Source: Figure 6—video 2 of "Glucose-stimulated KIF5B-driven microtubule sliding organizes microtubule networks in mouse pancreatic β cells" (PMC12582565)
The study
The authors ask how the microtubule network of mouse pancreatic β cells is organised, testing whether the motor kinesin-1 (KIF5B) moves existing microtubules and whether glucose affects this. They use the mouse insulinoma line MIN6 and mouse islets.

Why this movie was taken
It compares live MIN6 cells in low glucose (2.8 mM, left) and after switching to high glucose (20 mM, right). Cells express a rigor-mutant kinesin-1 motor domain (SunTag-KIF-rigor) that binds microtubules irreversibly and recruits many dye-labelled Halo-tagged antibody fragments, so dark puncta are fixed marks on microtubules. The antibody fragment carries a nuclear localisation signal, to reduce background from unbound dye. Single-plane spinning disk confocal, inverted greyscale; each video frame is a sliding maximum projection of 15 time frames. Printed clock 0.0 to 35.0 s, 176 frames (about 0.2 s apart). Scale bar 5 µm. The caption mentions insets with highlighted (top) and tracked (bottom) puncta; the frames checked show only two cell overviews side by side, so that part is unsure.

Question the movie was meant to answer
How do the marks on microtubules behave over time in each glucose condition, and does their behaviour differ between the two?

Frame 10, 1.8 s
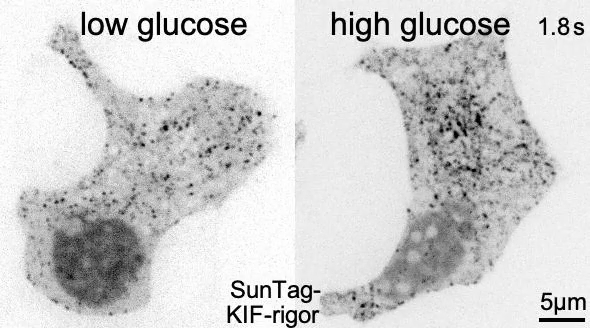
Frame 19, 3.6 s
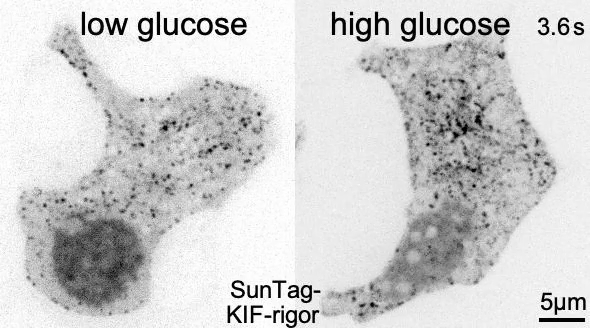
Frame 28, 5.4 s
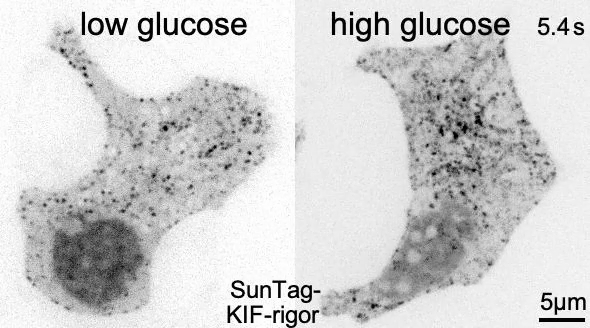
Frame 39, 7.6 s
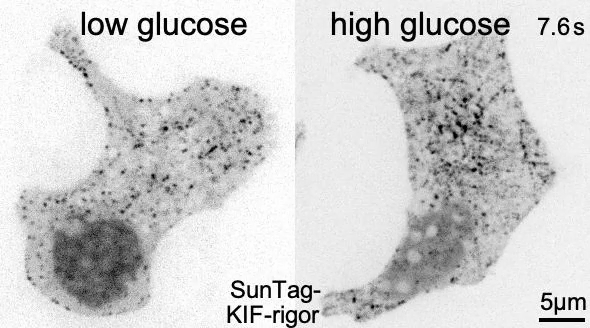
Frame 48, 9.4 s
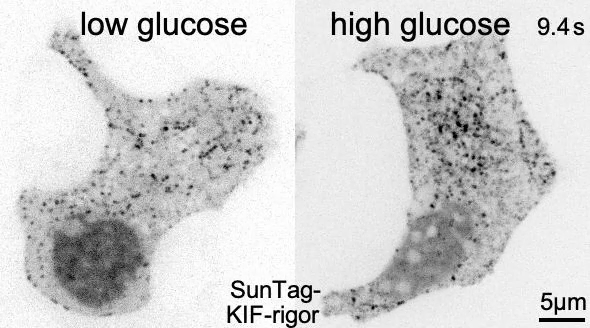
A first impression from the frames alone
One row seems to hold both fixed and moving marks, possibly a slider on its track. The inner marks of this row keep their places while the outermost creeps toward the edge, and the row draws out into a straighter diagonal by about 7 s. Rigor marks are fixed on the lattice, so on one microtubule the distance along the filament between marks cannot change. If that distance grows, the row must contain at least two filaments: a held track and one sliding along it. This would be more direct evidence for microtubule-on-microtubule sliding than a lone moving dot. The alternative is one bent filament straightening or levelling into the focal plane, which lengthens the projected row without sliding.

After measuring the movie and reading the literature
A moving mark leaves its fixed neighbour behind
In one row of one high-glucose cell, a mark thought to be stuck to a microtubule moved about 0.8 µm away from a neighbour that stayed put, which suggests two filaments, but most moving marks in these crowded cells have a fixed neighbour and nothing shows that one filament slid along the other.

The test that would settle this, counting filaments in raw frames with a tubulin label, cannot be run. The tests that can be run do not support a slider on its own track.

What is seen is one event in one row of one cell. Rigor kinesin marks should be stuck to the microtubule, so two on one stiff filament should keep their distance. Here the inner mark stays within about a pixel end to end while the outer mark leaves: separation rises from 0.70 µm to 1.54 µm between frames 1 and 40, about 0.12 µm/s. Whole-frame drift is at most 0.35 px, though two of four nearby control spots also moved about 3 px. The movement has a continuous streak and a pause.

The first reader's picture of the row is less accurate. A second fixed mark emerges only at frames 22-24 and an edge mark is clear by frame 31, so the row looks longer partly because marks were added. It becomes an arch, not a straight diagonal.

Straightening of one filament is unlikely, because about half of a 1.58 µm length would have to be hidden at the start without clear defocus. If both marks are lattice-bound, there are probably two filaments. That is inference.

Sliding of one along the other goes further. The mover's steps run at 5° and then 75°, against a row axis of 34-42°, and its net path is 25° off; no other mark moves with it. Having a fixed neighbour is not telling: 35 of 39 movers in this cell have one, as do 29 of 32 in low glucose and 30 of 34 and 43 of 59 in two KIF5B-depleted cells. Such neighbours lie along the mover's path no more often than chance, 17 of 104 here with 23 expected, and the same holds in the four other cells. These are crude scans of projected data, and they do not reproduce the paper's glucose difference.

I favour two crossing or adjacent microtubules. A vesicle-borne or hopping mark, and a one-mark cargo on a curved track, remain possible.

The paper plots stationary and moving marks, shows a different box of this cell, and already proposes cargo and track microtubules. The nearest other paper opened shows microtubules sliding both ways in Drosophila neurons. What remains is one measured pair, with cause and mechanism untested.

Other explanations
1. Slider on its held track: about 12%. The test it needs first, a filament label in raw frames, cannot be run. The tests I could run came out against it: no mark moved with this mover (0 co-movers at both thresholds), its step directions leave the row axis, and no co-linear excess exists. FOR: it starts in the row and the paper's model has cargo microtubules on track microtubules.
2. One filament straightening or levelling: about 10%. FOR: a faint line at frames 7-15 runs down-right from the mover and the later arch is flatter, so some curve may swing. AGAINST: at least 1.58 µm of contour would have to fit in 0.7-0.8 µm, needing about 1.4 µm of depth without clear defocus or a sub-micron in-plane bend (geometry, inference).
3. Mover not lattice-fixed (vesicle, partly active dimer with endogenous kinesin, hopping label): about 13%. The 0.12 µm/s mean is slow for kinesin-1 transport (established knowledge), but a lone mover with no co-mover is what this predicts too.
4. Identity or projection error: about 5%. The fixed mark at 497 sits where the mover began, so it could be an old mark hidden under it; similar mover amplitude before and after (about 128 and 123) argues against a bright one. The continuous streak argues against a hand-over.

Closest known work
Nearest: PMC12582565 (source, opened). Same cell and probe, with coexisting fixed and moving marks and a track/cargo model; what differs is only the distance measurement on this row. PMC4739764 (passages opened): photoconverted microtubules slide in both directions in Drosophila neurons and kinesin-1 is modelled as sliding antiparallel pairs; different label and cell, no fixed/moving pair in one row. Not opened, search abstract only: PMC7021487 (microtubule-microtubule sliding in neurites) and PMC5746200 (motor tracking of oppositely oriented dendritic microtubules). What is left as new: one measured pair, no new mechanism.

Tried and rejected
Drift and edge movement. A train of marks replacing one another: the inner mark stays continuous in the kymograph and the gap outside it is mostly pale when the new mark appears. A window-minimum reconstruction of the projection showed the same sloping path, but it is only an upper bound on the raw data. The first co-linear scan (1 of 24 in high glucose, rotated 2,0,0,0,3,2; 3 of 16 low, rotated 1,0,2,2,2,1) is weak and did not return this mover as a hit, so I ran a looser one that does recover it; it also found no axial excess. Co-movers exist elsewhere (7 of 39 high, 7 of 32 low, 6 of 65, 2 of 34, 9 of 59), so the test can find some, but I did not check these against chance. My trackers do not reproduce the paper's glucose or KIF5B differences cleanly (6 s movers 2.3% low, 2.5% high; 7.9% scrambled, 1.9% sh1, 4.4% sh2), so they are insensitive or biased in projected data.

